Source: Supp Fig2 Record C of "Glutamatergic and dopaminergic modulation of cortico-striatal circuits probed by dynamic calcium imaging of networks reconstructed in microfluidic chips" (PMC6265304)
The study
The authors grow mouse embryonic (E14) cortical and striatal neurons in separate chambers of a chip. One-way microchannels let cortical axons reach the striatal neurons. They use calcium imaging to test how glutamatergic and dopaminergic drugs act on network activity.

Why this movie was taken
It belongs to a pair (Records B and C) cited for perfusion of GluN2B-type NMDA receptor antagonists (ifenprodil or RO256981, 10 µM) into the striatal chamber, with cortical neurons stimulated by bicuculline, 4-AP and nimodipine. C is probably the recording with antagonist and B its comparison, but the text does not state this, nor which antagonist was used. Cells, about 18-19 days in vitro, are loaded with Fluo4-AM, which brightens when calcium rises. The frames appear in false colour on black; the chamber shown is not labelled. Imaging was epifluorescence at 5X, one image every 500 ms; the movie has 301 frames. No clock or scale bar is visible.

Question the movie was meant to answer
What pattern of calcium activity, if any, do the cells show over time under this condition?

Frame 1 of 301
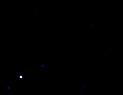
The system is a rebuilt cortico-striatal pathway, in which cortical neurons send axons through microchannels and release glutamate onto striatal neurons. Most striatal neurons are GABAergic projection cells, known to sit at hyperpolarized potentials and fire little without excitatory input. Glutamate opens AMPA receptors, and the resulting depolarization relieves the magnesium block of NMDA receptors, which then admit calcium. On the cortical side, bicuculline removes GABA-A inhibition and 4-AP blocks potassium channels, promoting bursts and transmitter release, while nimodipine closes L-type calcium channels. Fluo-4 reports the calcium that follows, from NMDA receptors, other voltage-gated channels or internal stores. The experiment asks how much of the striatal response depends on GluN2B-containing receptors, though whether antagonist is present here is only probable.

At the start, the population looks quiet: one compact, soma-sized source has very strong Fluo-4 signal, while a few others are barely above background and no synchronous network event is under way. The bright cell may be caught in a calcium transient, or may be damaged and chronically calcium-loaded; only a rise and decay would separate these. The dark field does not mean absent cells, since resting Fluo-4 is dim and the display probably hides baseline signal.

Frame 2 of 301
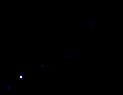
The network stays quiet over this half second: no further cell rises out of the dark, and the one strongly Fluo-4-bright cell keeps the same signal. The faint sources elsewhere differ only by flicker, so they give no evidence of calcium entering or leaving those cells.

The steady bright cell does not yet settle whether it is active or chronically calcium-loaded. In cultured neurons, a burst-driven somatic Fluo-4 signal typically rises within one or two such frames but takes from about a second to several seconds to fall, as pumps and exchangers clear calcium and the dye releases it. A plateau this short fits either reading, and because the cell appears saturated on the display, a modest decline could go unseen. Its neighbours' silence does show that it is not part of a visible population burst at this moment. One quiet interval says nothing about receptor block, since cortical bursts are commonly separated by seconds.

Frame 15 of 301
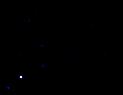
The network stays essentially silent for about 6.5 s, and the brightest cell now looks less like a neuron in a burst. Its Fluo-4 signal holds without a visible dip, longer than most single burst transients would last. A sustained calcium load is more likely, probably in a damaged cell whose pumps and exchangers no longer restore low calcium, although display saturation could hide partial decay, and a dye-filled dead cell or a prolonged depolarization would look similar.

At the very end, a few scattered cells appear marginally above background together, including one not seen before. If real, this could be the foot of a shared synaptic drive, with a cortical volley depolarizing several cells at once. The increase is barely larger than earlier flicker, however, and could be a compression effect, so only a continued rise would establish a network event. The silence alone still cannot be attributed to GluN2B block.

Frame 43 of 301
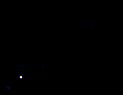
The network stays silent for another 14 s, and the possible shared synaptic drive suggested in the previous note is not supported. Those faint cells fall back mostly within about a second instead of climbing, and later wavering does not exceed the earlier flicker, so no population calcium transient is visible.

Record B gives this silence its meaning. It shows the same cells, and there about 25 of them rise together every 4 to 13.5 s, reaching far above anything here. A simple pause between volleys of that rhythm is therefore becoming unlikely. Either the drive has slowed or failed, or each response has shrunk below the display limit. If these are striatal neurons under GluN2B block, AMPA receptors and NMDA receptors lacking GluN2B could still carry some cortical drive, so block would be expected to shrink responses rather than necessarily abolish them.

The bright cell has now held its Fluo-4 signal for about 21 s, outlasting an ordinary burst transient, and it is just as persistently bright in Record B. This strengthens the case for chronic calcium overload or a dye-filled dead cell.

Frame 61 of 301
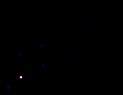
The network remains quiet for most of these 9 s, but at the very end a few scattered cells rise marginally above the dark together. One of them, the nearest faint neighbour of the bright cell, was already weakly visible and is only slightly stronger now, while at least two others were not distinguishable just before. A weak cortical volley reaching several cells could produce such a shared, small calcium rise, probably through a few spikes or subthreshold depolarization rather than a full burst. A similar faint co-appearance around 7 s faded without growing, so this one also needs a continued climb before it counts as a network event, since a compression refresh could lift dim cells simultaneously.

The bright cell has now held its Fluo-4 signal for about 30 s and does not change with the others, further favouring chronic calcium load or a dye-filled dead cell over participation in network activity.

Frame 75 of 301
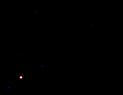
The network still produces no population calcium transient over these 7 s, and the weak shared rise suggested at about 30 s is not supported. The newly visible cells fade within about half a second, while the bright cell's faint neighbour merely wavers.

One distant cell does rise by itself: it lifts out of the dark over about a second, is strongest at about 34.5 s and fades over the next second or so. That course would fit a few spikes in one neuron without network recruitment, although the signal is close to the display limit. Another cell flashes in a single sample at about 36 s and is too brief to count. Neither resembles Record B, where a burst lifts nearly every cell in this field at once and the calcium takes seconds to clear.

The bright cell keeps its high Fluo-4 signal, now for about 37 s. One side of its rim dims while the opposite side brightens, so the soma is being displaced slightly, by roughly a tenth of its width, rather than losing calcium. The chronic-load or dead-cell reading stands.

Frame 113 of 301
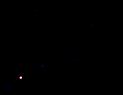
The network still shows no population calcium transient over these 19 s, but small rises recur in several cells. At about 38.5 s the outer neighbour of the bright cell roughly doubles its faint signal, then declines unevenly over about 3 s, while the inner neighbour and a few distant cells lift marginally. A second, briefer coincidence follows at about 50 s. A weak synaptic volley evoking a few spikes would give such a small, slowly cleared calcium rise. Each coincidence involves only about five cells near the display limit, so chance flicker remains possible for either one. Record B shows the contrast: there the same cells burst together strongly about every 9 s.

The bright cell holds its Fluo-4 signal for about 56 s. Its soma shifts smoothly by roughly a further sixth of its width while its faint neighbours stay in place, as a loosely attached cell might when nudged by flow. It does not swell, shrink or visibly clear calcium, so failed calcium extrusion, or dye trapped in a dead cell, remains the likeliest explanation. Receptor block could explain why responses are so much weaker than in Record B, but which recording contains the antagonist is not stated.

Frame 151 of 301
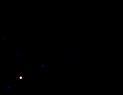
The network again produces no population calcium transient over these 19 s, so half the recording (about 75 s) has passed without strong recruitment. Small coincident rises continue. The outer neighbour of the bright cell flickers up repeatedly between about 61 and 63 s while the inner one strengthens slightly. At about 71 s roughly six cells lift together, and the outer neighbour more than doubles its faint signal for about a second. Cells with resting Fluo-4 near the display limit would flicker independently, whereas these lift together more often than independent flicker predicts. Weak shared synaptic drive is therefore plausible, though each rise remains close to the limit.

The bright cell still shows no visible decay, and its slow displacement has nearly stopped, further favouring a chronically loaded or dead cell that is loosely held.

Poor axonal connection is not a good explanation for the quiet, because in Record B the same cells burst together strongly. If this is the striatal chamber, the near silence is compatible with weakened NMDA-receptor drive, with failing cortical output, or with responses shrunk below what the display shows.

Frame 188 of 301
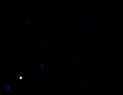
The network stays near silent for most of these 18.5 s, then shows its best candidate so far for a shared calcium rise. At about 79.5 s several distant cells are briefly visible together, only weakly. At about 93.5 s the outer neighbour of the bright cell nearly triples its signal within half a second, the inner one about doubles, and distant cells join, about eight in all.

A volley exciting many cells at once would produce this: glutamate depolarizes them together, and calcium enters through NMDA receptors or voltage-gated channels. Two things favour it over a display effect. The signals appear at the positions of cells that burst together in Record B, and the spaces between cells barely change. The response is very small, reaching on average less than those cells hold between bursts in Record B. If GluN2B is blocked, AMPA receptors and NMDA receptors lacking GluN2B could still support such a remnant. It is one time point so far, and only its decline can test the reading.

The bright cell, its Fluo-4 signal still high and probably saturated, shows no matching change, consistent with chronic calcium load or dye trapped in a dead cell.

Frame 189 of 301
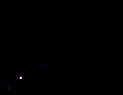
The network falls back to near silence within half a second: both faint neighbours of the bright cell dim together, and the distant cell that had joined them is almost lost. The outer neighbour recovers a little half a second later, but nothing grows or spreads.

Full calcium clearance usually takes longer, about one to several seconds as pumps and exchangers work, so this abrupt fall leaves the event uncertain. It does not exclude a small transient, however. In Record B these two neighbours usually stay within a tenth of their peak for only half a second to a second. If the display here hides everything but the tip of a response, the tip could appear and vanish this quickly. A very small shared event from a few spikes is therefore possible, and so is an effect of image compression on near-threshold signal.

The bright cell keeps its high signal while its neighbours dim, as expected for chronic calcium load or a dye-filled dead cell, though saturation would hide a small change.

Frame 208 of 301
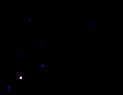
The network stays near silent for about 8 s, then about eleven separated cells brighten together at about 103.5 s. The inner neighbour of the bright cell rises nearly fourfold within half a second, the outer one more than doubles, the distant cell that joined at 93.5 s reappears, and a small cluster on another side of the bright cell becomes visible. One further distant cell had already been growing more visible for about 3 s.

So many separated cells rising in one sample is more than independent flicker would produce, and they lie where neurons burst together in Record B. A weak network volley is the likelier cause: a few spikes in each cell, with AMPA receptors and any unblocked NMDA receptors providing the drive. The 10 s since the previous shared rise also falls within the 4 to 13.5 s spacing of the bursts in Record B. Compression can still distort the size and shape of signals this weak, so the decline matters.

The bright cell keeps its high Fluo-4 signal throughout, so its likely chronic load or death still stands.

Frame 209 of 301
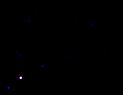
The network's shared calcium rise at about 103.5 s falls over the next half second but does not vanish. Averaged over the cells, a little under half of the gain remains. The inner neighbour of the bright cell loses most of its extra signal, while the outer neighbour dims only slightly. The small cluster that had just appeared keeps nearly all its signal, one distant cell fades by about half and another is still at its brightest.

This unequal, partial decline differs from the near-total drop after 93.5 s. It is what small calcium transients would look like as pumps and exchangers clear cells that received different amounts of input. A whole-image effect should instead have dimmed them alike, although compression still adds error to signals this weak. The event is therefore probably a weak network response, far smaller than the bursts of the same cells in Record B.

The bright cell keeps its high signal, with no sign of calcium clearance or swelling.

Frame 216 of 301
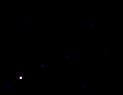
The network completes its recovery from the shared rise at about 103.5 s. The mean signal of the cells declines over about the first 1.5 s of this interval and then stays near its earlier level. The outer neighbour of the bright cell falls stepwise over about a second and drifts lower until 107.5 s, while the small cluster beside the bright cell stays visible until about 105 s before dropping out. A fall spread over one to two seconds is expected when calcium pumps and exchangers clear a small load, and it parallels the faster part of the decline after bursts in Record B.

The inner neighbour stays weakly visible at its usual level, and distant cells waver in and out. Such residual differences could reflect unequal resting Fluo-4 or unequal input, and at this brightness compression also contributes.

The bright cell keeps its high Fluo-4 signal, so chronic calcium load or death still fits. The event shows that some common drive probably still reaches these cells, but not which receptors carry it.

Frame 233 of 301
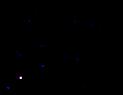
The network stays near silent for about 7 s, then a third clear shared rise begins at about 115.5 s and is still present at 116 s. About nine cells take part. The outer neighbour of the bright cell climbs over two samples to more than double its level, the inner one also strengthens, and the small cluster and several distant cells become visible.

Because the rise lasts and builds across successive samples, a one-frame display effect is unlikely. A weak network volley fits better: synaptic depolarization of many cells, a few spikes in each, and calcium entry through voltage-gated channels and any unblocked NMDA receptors. The spacing of about 10 and 12 s between the three rises resembles the slower intervals between bursts in Record B, where the same cells respond far more strongly. The rhythm of the drive may therefore persist while the response is much reduced.

The outer neighbour had come back from near loss and faded again by 114.5 s, which is probably threshold flicker or isolated small activity. The bright cell holds its signal without decay, still fitting chronic calcium load or death.

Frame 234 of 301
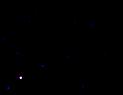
The network's third shared rise is now declining, but gradually. Half a second after 116 s more than half of the average gain remains and about eight cells are still above their usual level. The outer neighbour of the bright cell dims only slightly, the inner one more, and some distant cells fade while another, at the field's edge, becomes just detectable. That late cell is a neuron that also bursts in Record B, so it could have been recruited slightly late, although its signal is at the display limit.

A partial fall of this size over half a second is compatible with calcium being pumped and exchanged out of lightly loaded cells. This rise therefore behaves more like a small synchronous calcium transient than the one at 93.5 s did. It still reveals only a remnant of what these cells can do.

The bright cell keeps its high Fluo-4 signal, and chronic load or death still fits.

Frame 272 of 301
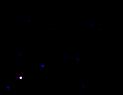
The network produces two more weak shared rises over these 19 s. After the rise at about 116 s subsides, about nine cells brighten together at about 121.5 s, with the inner neighbour of the bright cell more than doubling, and the mean signal then declines. At about 134.5 to 135 s ten or more cells brighten together, including both neighbours and several distant cells. By 135.5 s the average is already falling, although the inner neighbour is still strong, so seen alone that cell might seem to be firing by itself.

These look like weak network volleys, with synaptic depolarization of many cells evoking a few spikes in each. They come about 6 and 13 s apart, as irregular as the bursts in Record B. The cells also stay slightly brighter between rises than in the first half of the recording. Resting calcium or dye signal may be creeping up, perhaps because drive is recovering, but nothing here identifies the cause.

The bright cell still shows no decay after about 135 s, so chronic calcium load or a dye-filled dead cell remains likeliest. The small size of the responses fits partial loss of NMDA-receptor calcium entry, or weaker cortical drive, equally well.

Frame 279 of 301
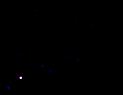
The network shows its clearest calcium decay so far. Averaged over the cells, the signal from the shared rise at about 135 s falls steadily through this interval and reaches its earlier level by about 138.5 s. A smooth decline lasting about 3 s is what pumps and exchangers produce when they clear a small calcium load, and it matches the seconds-long falls after bursts in Record B. This supports a genuine synchronous transient, though a very weak one.

Individual cells are noisier than the average. The inner neighbour of the bright cell loses much of its extra signal in half a second, stays slightly raised for about 2 s and then returns to its usual faint level. The outer neighbour declines slowly and unevenly, and distant cells drop out at different times. Signals near the display limit would break up a smooth decay in this way, and cells may also have received unequal input.

The bright cell holds its signal to about 139 s, still fitting chronic calcium load or death.

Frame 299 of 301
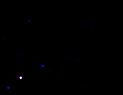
The network stays near silent for about 8.5 s, then another shared rise builds from about 148.5 s and is still strong at 149 s. The inner neighbour of the bright cell, weak and nearly steady until then, rises more than threefold. The outer neighbour climbs over several samples, and the distant cell that took part in earlier rises appears with a few others. Its growth over successive samples favours a weak network volley, evoking a few spikes in each cell, over a display effect. It comes about 14 s after the previous one. Only about a second of recording is left, too little to follow a full calcium decay.

The bright cell has held its signal without visible decay for about 149 s, as expected for chronic calcium load or a dye-filled dead cell. Thus no moment shows a strong population burst, although weak shared events recur in the second half. In Record B the same cells burst strongly about every 9 s, so the network can be driven. GluN2B block could explain the reduced responses here, but so could weaker cortical output, and which recording contains the drug is not stated.

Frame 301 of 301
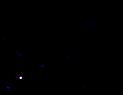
The network ends the recording with the shared rise at about 149 s fading gradually over the last second. The inner neighbour of the bright cell dims in two similar steps, the outer neighbour declines only slightly, and the distant cell that had joined them halves and is then lost. The average signal falls by about a third but remains above its level before the rise. This graded, unequal fall is compatible with calcium clearance after a few spikes. The small cluster beside the bright cell still brightens as the others fade, so the cells do not all follow one course, and signal near the display limit adds noise.

The bright cell has not visibly decayed in about 150 s, so chronic calcium load or dye trapped in a dead cell remains likeliest. The movie therefore shows a network that is almost silent but probably not disconnected: it lacks strong bursts and keeps only faint synchronous remnants. GluN2B block is one plausible contributor. Without confirmation of the drug, and proof that the cortical cells were firing, the reduction cannot be assigned to it.

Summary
Cortical neurons are meant to drive striatal neurons through axons that release glutamate. AMPA receptors depolarize the striatal cell, NMDA receptors then admit calcium, and Fluo-4 reports the rise. In similar chips, striatal calcium oscillates in step with cortical activity, at about 0.23 Hz during cortical stimulation with bicuculline, 4-AP and nimodipine (PMC6072786). A GluN2B antagonist, if present, would remove part of the NMDA-receptor calcium entry.

Record B shows the same cells. There about 25 of them burst together 22 times in 200 s, every 4 to 13.5 s, and the calcium takes seconds to clear. Here, over 150 s, no such burst occurs. One cell holds a very strong, probably saturated signal throughout both recordings, which fits chronic calcium load or a dye-filled dead cell. The others stay near the display limit, with small, uncertain coincidences in the first half. From about 93.5 s, weak shared rises recur at about 93.5, 103.5, 116, 121.5, 135 and 149 s, each in about six to eleven cells. The first collapses within half a second, but several later ones decline over one to three seconds. They probably are small synchronous calcium transients.

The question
The movie answers it largely. The cells are almost silent, with no strong synchronous transient, one sustained source and, in the second half, faint shared rises. Their mean peak is below the level the cells hold between bursts in Record B. The persistent signal is seen from frame 1 to 301. Frames 187–189, 207–212, 231–236, 243–245, 269–279 and 296–301 show the weak rises and their declines. Events below the display limit would be missed, and although the bright cell's edge looks similarly scaled in both records, identical display settings are not proven.

The comparison with Record B shows reduced responses, not their cause. The chamber, drug and order of the two recordings are unconfirmed, and cortical firing is not visible. Partial loss of NMDA-receptor calcium entry and weaker cortical drive both fit.

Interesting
1. The bright cell shifts smoothly by somewhat under half its width, mostly between about frames 40 and 150, then stays put, while its faint neighbours do not move. It may be a loosely attached dying cell moved by perfusion. Confidence is high for the shift and low for the cause. Propidium iodide and a flow-off control would test this.

2. The weak shared rises may be volleys whose rhythm survives while their size is reduced, spared by AMPA receptors and NMDA receptors lacking GluN2B. Their 6 to 14 s spacing resembles that of the bursts in Record B, and more cells coincide than independent flicker predicts. Confidence is moderate for the synchrony and low for the receptors. Uncompressed traces with cortical recording, then AMPA-receptor block or TTX, would test it.

3. The cells are slightly brighter between events, and the shared rises clearer, in the second half than in the first. Drive or calcium handling may be recovering, for example from drug or handling, but a display drift cannot be excluded. Confidence is moderate for the change and very low for its cause. A longer recording with timed drug entry and washout would separate these.

